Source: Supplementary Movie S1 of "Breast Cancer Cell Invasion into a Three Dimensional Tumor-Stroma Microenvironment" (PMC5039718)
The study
The authors build a chip with two adjoining 3D gels, load breast cancer cells into the inner one, and examine the cells' behaviour and shape with and without epidermal growth factor (EGF) supplied from side channels.

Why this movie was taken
It is a wide view of live cells in the chip. The cells appear to be human SUM-159 breast carcinoma cells, the main line used; neither the line nor the EGF condition is stated for this movie. In the standard assay, the inner chamber (tumor region) holds cells in 1:1 Matrigel and collagen I, and the surrounding outer chamber (stromal region) is loaded with collagen I without cells. Both chambers are bordered by dark trapezoidal micro-posts, seen as an inner and an outer arc. Single greyscale transmitted-light panel, no fluorescent marker. The clock runs from 0 to about 18 h 31 min. The stated interval is 45 min, but 66 frames over this time suggest about 17 min. Day of culture at the start is not given. Scale bar 200 µm.

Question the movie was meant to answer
What do the cells in the two gel regions do over about 18 h, in position, direction and shape?

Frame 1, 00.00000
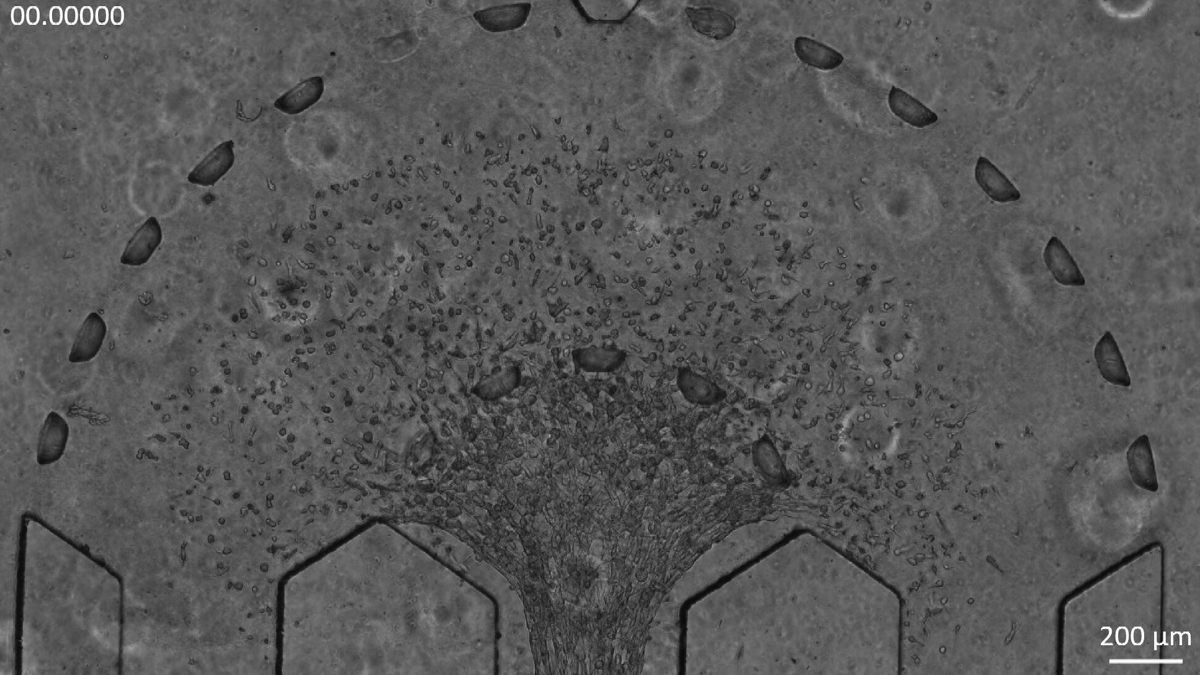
The system is a model of a carcinoma invading its surroundings: breast cancer cells, probably the mesenchymal-like SUM-159 line, live inside a three-dimensional matrix. In the standard assay, the inner arc of posts separates a cell-laden Matrigel/collagen "tumor" from a collagen "stroma" loaded without cells. To move, such cells typically extend actin-driven protrusions, grip fibers through integrins, pull with actomyosin, and squeeze through or proteolytically widen the pores. EGF can stimulate this machinery, but whether it is present here is not stated. The movie asks whether cells in each region travel, in which direction, and how their shape changes.

At the start, the tumor region is already crowded. Cells in the narrow neck are elongated and lie side by side, following its curved edges, an arrangement that suggests guidance by aligned or tensed matrix, perhaps tightened by the cells' own pulling. Nearer the inner posts they are less ordered. Hundreds of mostly single cells already occupy the stroma, reaching roughly 600 µm beyond the top inner post but thinning out before the outer arc. Many are compact or round; others are spindle-shaped. They may have invaded earlier or been carried in during gel loading; one frame cannot distinguish these, nor show which cells are motile.

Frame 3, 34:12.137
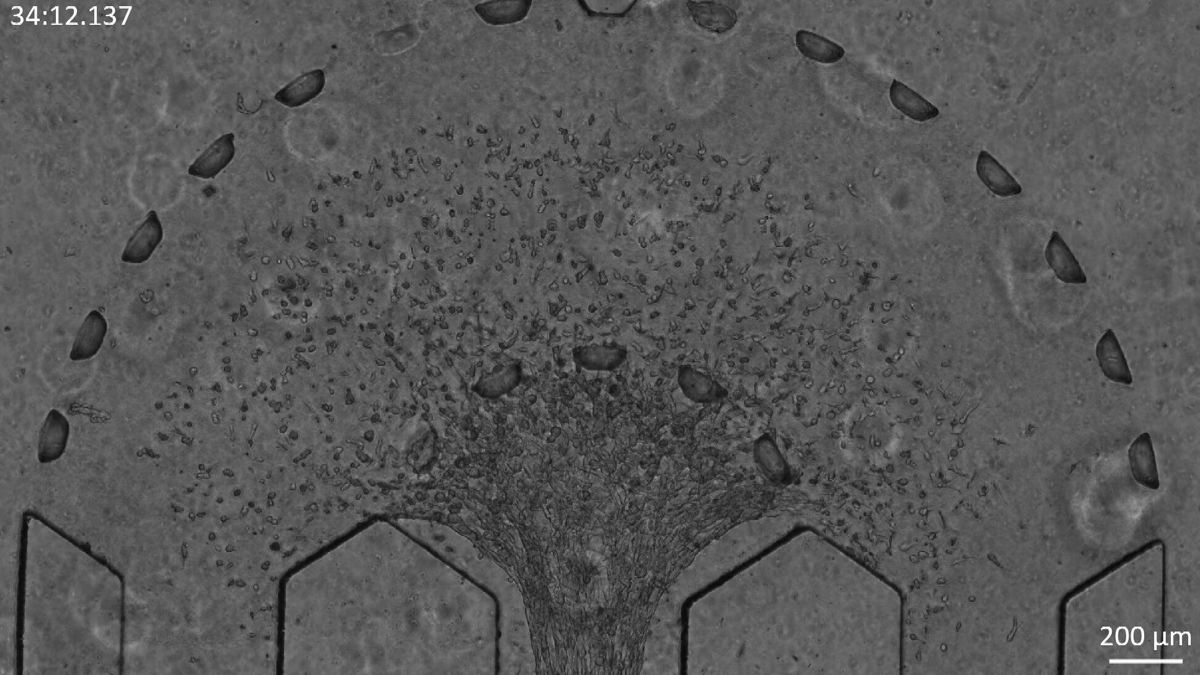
Over about 34 minutes the carcinoma cells hold their overall arrangement: the tumor region stays packed, its neck cells keep their parallel alignment, and the stromal cells still thin out well short of the outer arc. The cell edge lies slightly farther out, but the outer posts shift by a similar amount, so this is not evidence of invasion. Breast carcinoma cells in other collagen gels often advance only about 10 µm or so per hour, so little net travel is expected yet.

Shape has not measurably changed either. About three in ten cells near the outer edge of the population and nearly four in ten beside the inner posts are at least twice as long as wide, the same as at the start. The spindle-shaped cells with short tapered ends are therefore a standing part of a mixed population, probably already holding protrusions on collagen, rather than a response that has just begun. A lasting rise in that share, followed by displacement relative to the posts, would support active migration.

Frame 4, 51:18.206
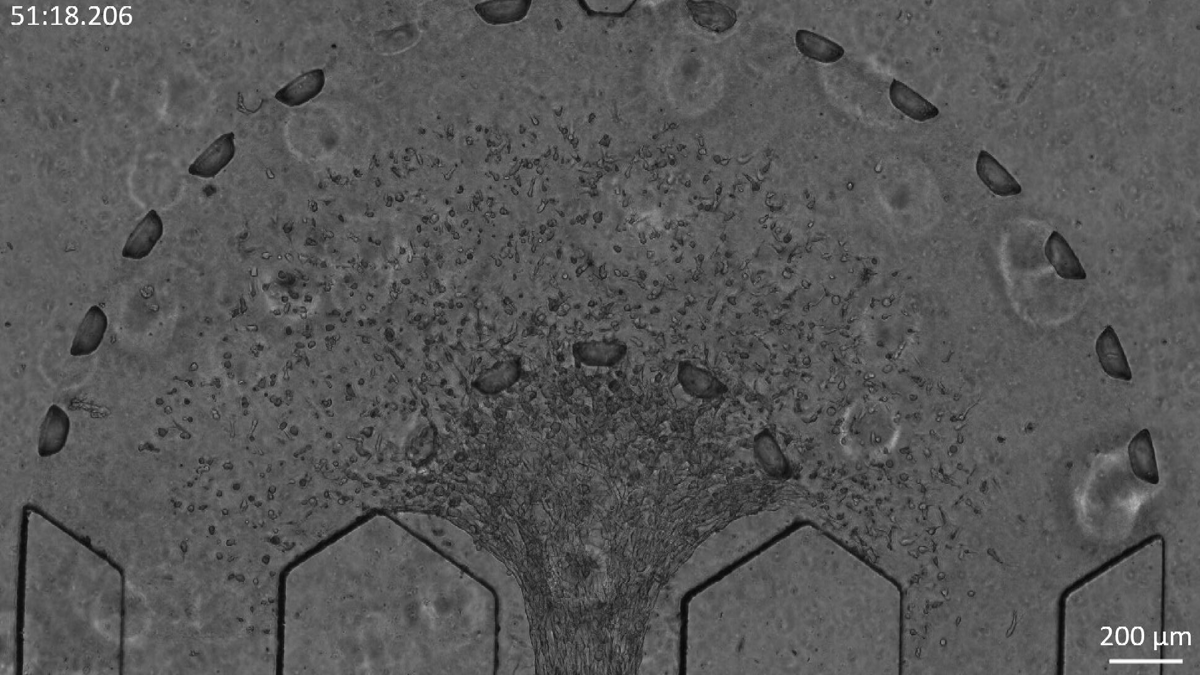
The carcinoma cells make no clear net advance over these 17 minutes. The whole field drifts slightly, posts included, and relative to the posts the stromal population ends at about the same distance. Individual movements smaller than a cell length could still be hidden in this wide view.

Many stromal cells near the inner posts keep tapered or angular outlines beside round neighbours, and the share of elongated cells has not risen. That fits cells holding stable, probably integrin-anchored protrusions in collagen, with the cell body yet to follow.

In the neck, the densely packed cells form a smooth, inward-curving edge that stands clear of the chamber walls and does not visibly retreat. Such an edge is what a contractile tissue strung between anchor points would form, with cell pulling balanced by matrix resistance. The gel boundary formed during loading could give the same curve, so contraction remains a guess.

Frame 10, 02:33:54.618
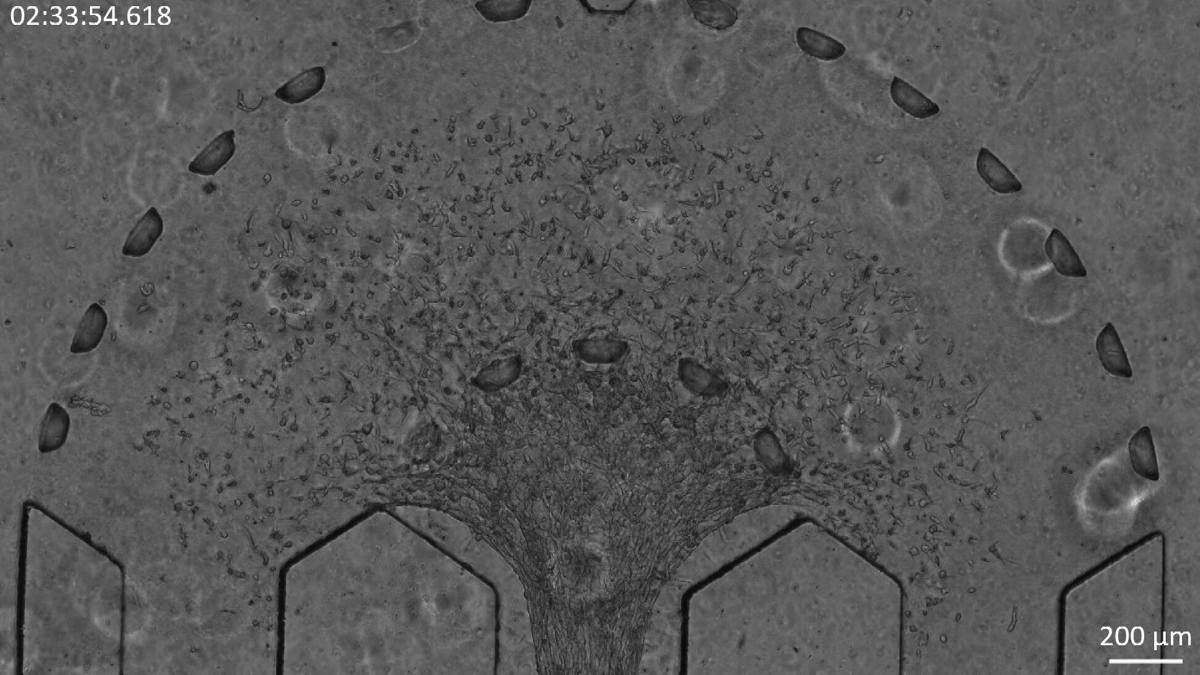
The stromal carcinoma cells are spreading out of their rounded state into a mesenchymal, spindle-like one, while the population itself has moved only slightly. Over about 100 minutes, more cells just beyond the inner posts become slender, with long thin processes in place of compact, dark outlines. The change builds gradually and persists while the posts stay similarly sharp, so focus is unlikely to explain all of it.

Underneath, actin polymerization is probably extending protrusions that integrins anchor to collagen, with actomyosin then stretching the body between grips. Above the top inner posts the processes point in several directions, so the cells look more like they are exploring than following one outward cue. Round neighbours remain, so the response is uneven.

Relative to the posts, the upper margin lies only about 15-20 µm, a cell length or less, farther out, so shape is changing ahead of any large net invasion. The left edge of the neck has begun to draw away from the chamber wall, by roughly 5-10 µm, while staying smooth and curved. A boundary fixed at loading would not move, so the packed cells are probably pulling it in, though passive gel shrinkage could look the same at first.

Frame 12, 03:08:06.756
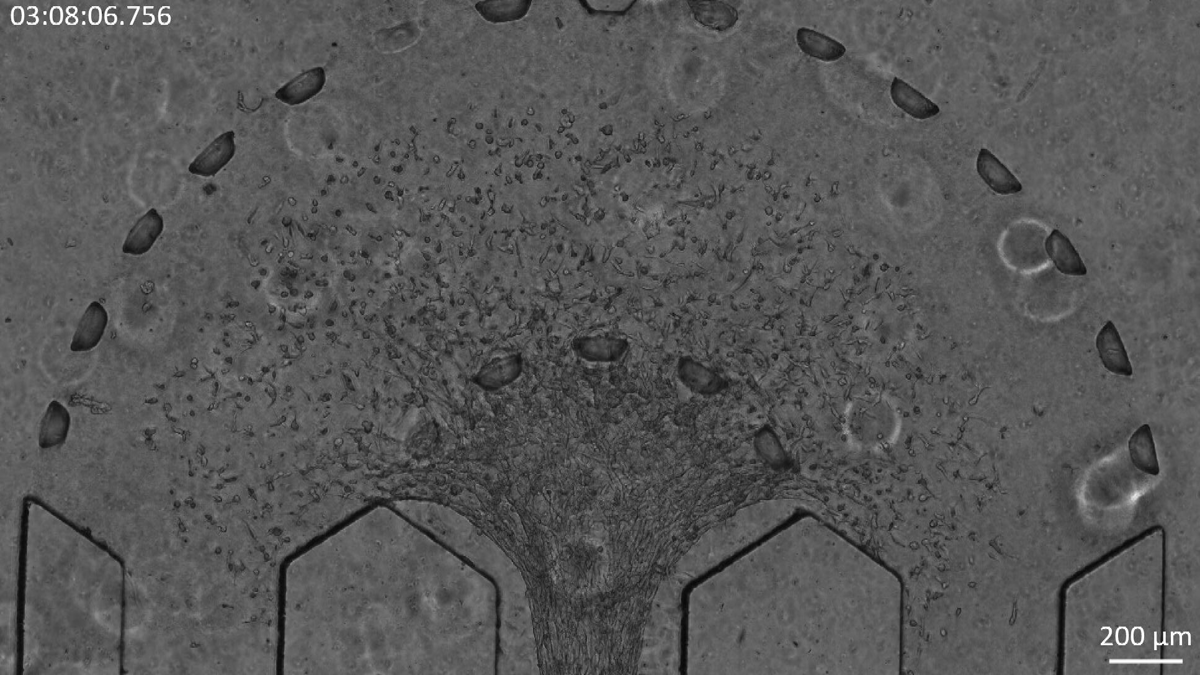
The stromal carcinoma cells appear to be holding and locally adjusting their spindle shapes rather than invading outward together. Over these 34 minutes, slender cells with fine processes persist just beyond the inner posts, still pointing in mixed directions among round neighbours, while the population's outer limit stays at nearly the same distance from the outer posts. This fits a slow cycle in which actin extends protrusions, some integrin contacts hold and others release, and actomyosin shifts the body only in small steps. Those steps would be hard to resolve at this scale, and the molecular cycle is inferred.

In the tumor region, the cells remain densely packed and the neck keeps its lengthwise alignment. Its curved edge lies slightly nearer the inner posts, but the chamber walls shift with it, so nearly all of that change is uneven image registration. Measured from the wall itself, the edge moves by only a few micrometres here, too little to show by itself whether the packed cells are still pulling it inward.

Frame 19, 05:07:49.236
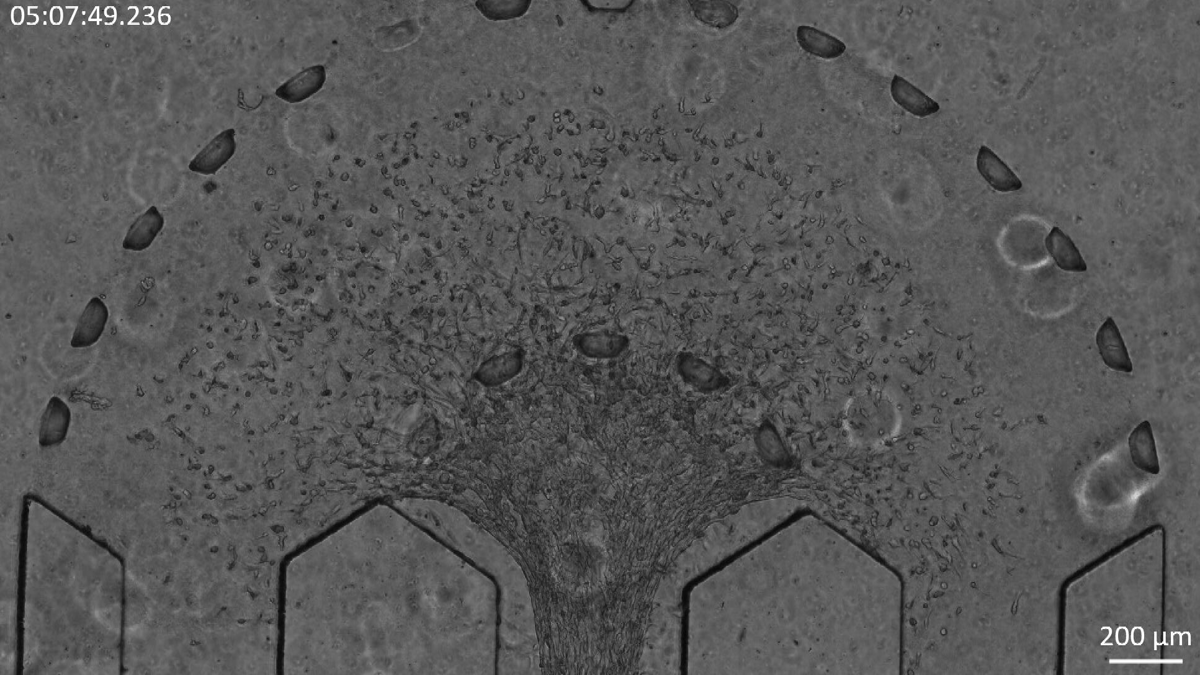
The stromal carcinoma cells are drawing out further and have begun a slow spread on every side. About half of those just beyond the inner posts are now slender or branching, up from under four in ten at the start, while most farther out remain compact. Over these two hours the margin shifts outward by about 15 µm on average, more on the right than on the left. Near it some cells travel while neighbours stay put, which fits slow single-cell migration better than flow of the whole gel.

Orientation depends on place. In the gaps beside the left inner posts, long cells lie side by side along the paths out of the tumor region; above the top posts, directions are mixed. Traction from the packed cells has probably aligned collagen at the left, giving contact guidance, although gel flow during loading could have done the same. The neck keeps its alignment while its edges continue to creep away from the walls, by about 13 µm on the left and 6 µm on the right since the start, as slow contraction would do.

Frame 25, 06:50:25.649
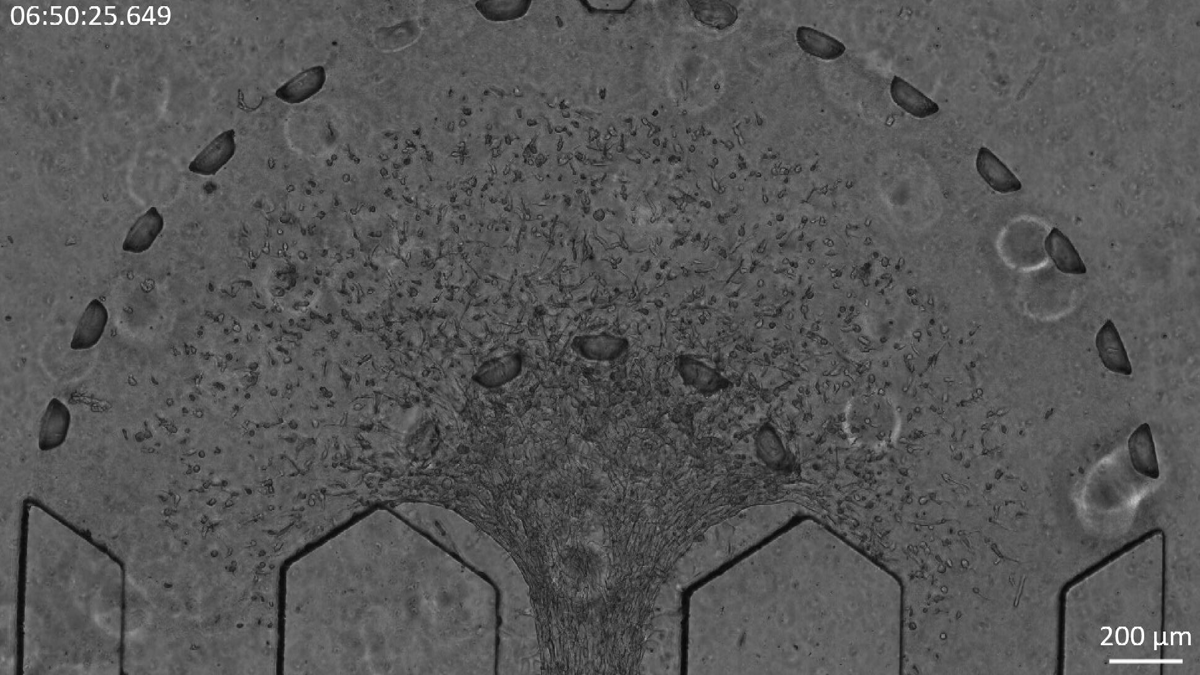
The stromal carcinoma cells are now making the small migratory steps that their spindle shapes anticipated, and the margin loosens outward all round. Over these 100 minutes it advances by about 14 µm on average, roughly 8 µm per hour, by similar amounts at the top, left and right, while the outer posts barely move. Some cells travel outward while neighbours stay almost still, which favours individual migration over flow of the whole gel. No cohesive front forms.

Among the stromal cells, bodies rearrange locally and slender shapes coexist with compact ones. Beside the left inner posts, fine processes look no longer than before, so elongation is not simply increasing. That fits repeated extension, grip and release, probably through actin, integrins and actomyosin.

The packed cells keep their aligned tracks, and the curved neck edges have crept a few micrometres farther from the walls, in line with slow, sustained contraction.

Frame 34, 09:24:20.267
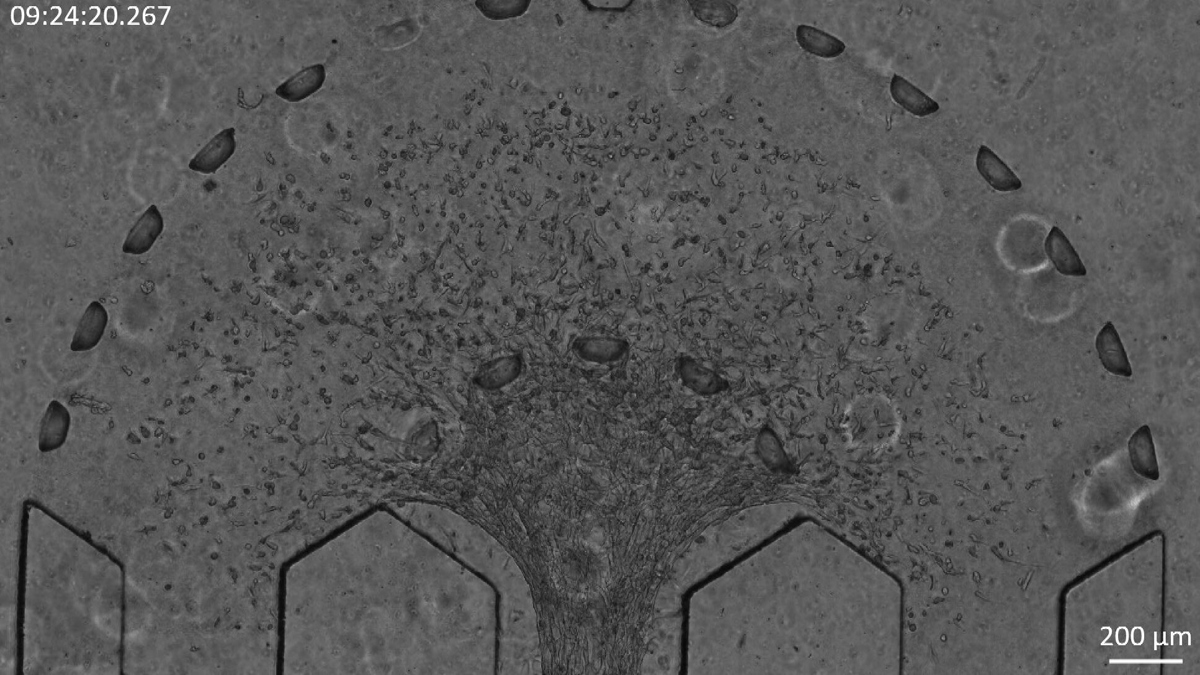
The stromal carcinoma cells continue to disperse as individuals, and the margin loosens on all sides. Over these two and a half hours it shifts outward by about 20 µm on average, and by nearly 40 µm at the upper right, while the nearby outer posts shift only slightly. That is about 8 µm per hour for the margin, plausible for mesenchymal migration through collagen. Most cells stay behind it, and there is still no cohesive front.

Just outside the gap between the left and top inner posts, long cells persist as a loose fan pointing outward, continuous with the packed tumor region, even as individual outlines rearrange. This strengthens the case for contact guidance along aligned collagen, probably sustained by cell traction, though the fibers themselves are not resolved. Elsewhere near the posts directions are more varied, so the guidance looks local.

The neck keeps its alignment, but its left edge now stands about 25 µm farther from the wall than at the start, and the right edge about 10 µm. The packed tissue is therefore contracting slowly while the stromal cells spread.

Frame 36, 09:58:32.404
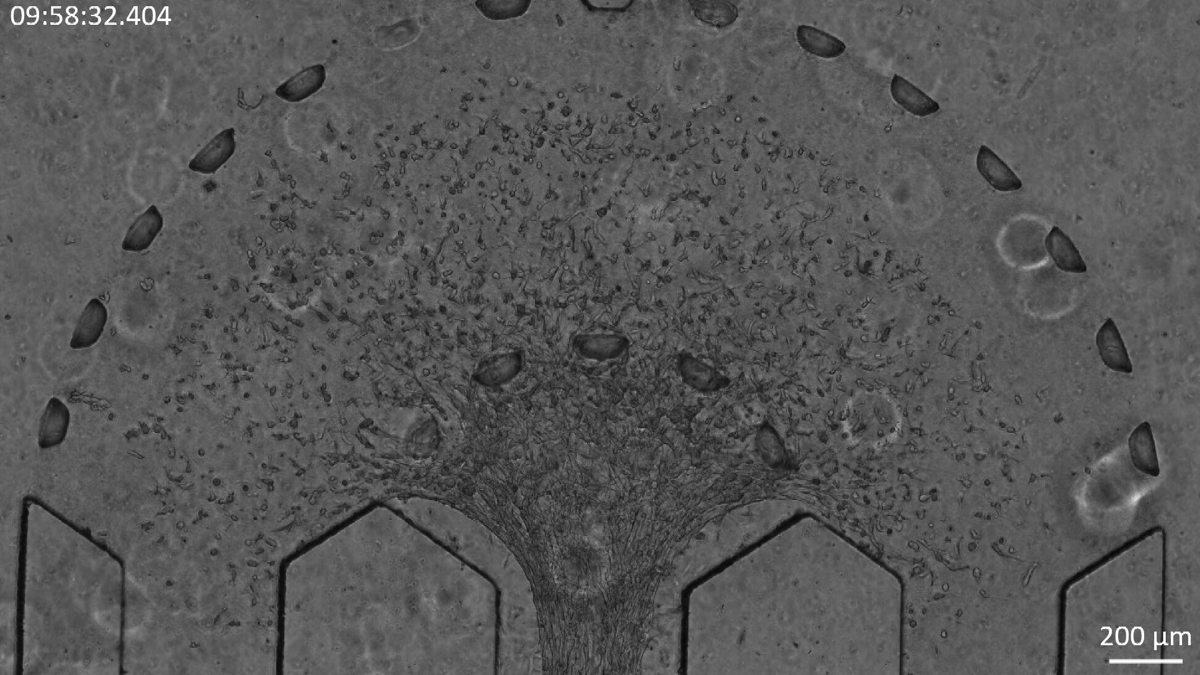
The carcinoma cells keep remodelling locally, with no further clear outward advance in these 34 minutes. The margin stays within a few micrometres of its earlier position once the slight post drift is allowed for. At the roughly 8 µm per hour seen earlier, it would move only about 5 µm, so this short pause does not argue against slow migration. Just beyond the top inner post, small outlines bend and regroup among spindle and round neighbours, probably through continued protrusion, grip and release.

The packed region shows where guidance is strongest. Cells form long parallel tracks along both curved edges, continuing outward past the lower inner posts, whereas those behind the top posts form a disordered mesh. In other contractile gels, tension along a free edge between anchors aligns cells and fibers this way. These edges have also been drawing slowly inward, which favours cell tension over a pattern merely left by gel flow during loading.

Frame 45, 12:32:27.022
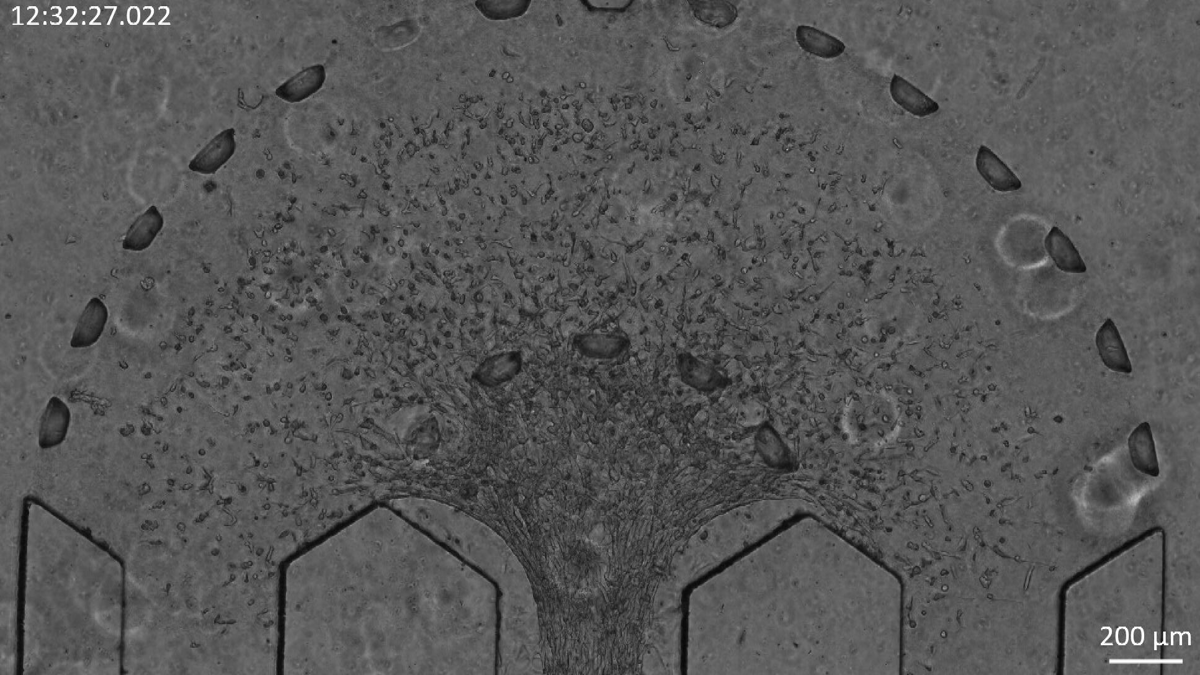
The packed carcinoma tissue is now pulling itself inward visibly while stromal cells keep dispersing. Between the two right inner posts a clear patch opens and widens to about 50 µm, with a sharp, rounded rim, and both neck edges draw several micrometres farther from the walls. Cells strung between posts and pulling on a shared matrix could tear or peel away at such a gap; local death or matrix digestion could also clear it, and none of these is resolved.

The stromal margin advances by about 16 µm over these two and a half hours, again on all sides. Just beyond the top inner posts, slender cells with long, thin processes change outline from one time point to the next, which suggests active protrusion and retraction. Near the gap between the top and right posts some point outward, but the tendency is weak; outward alignment is clear only in the left gaps. Many cells at the margin remain compact or rounded, so elongation is still strongest near the packed tumor. Some rounding could be weak adhesion or mitosis, but no division is resolved.

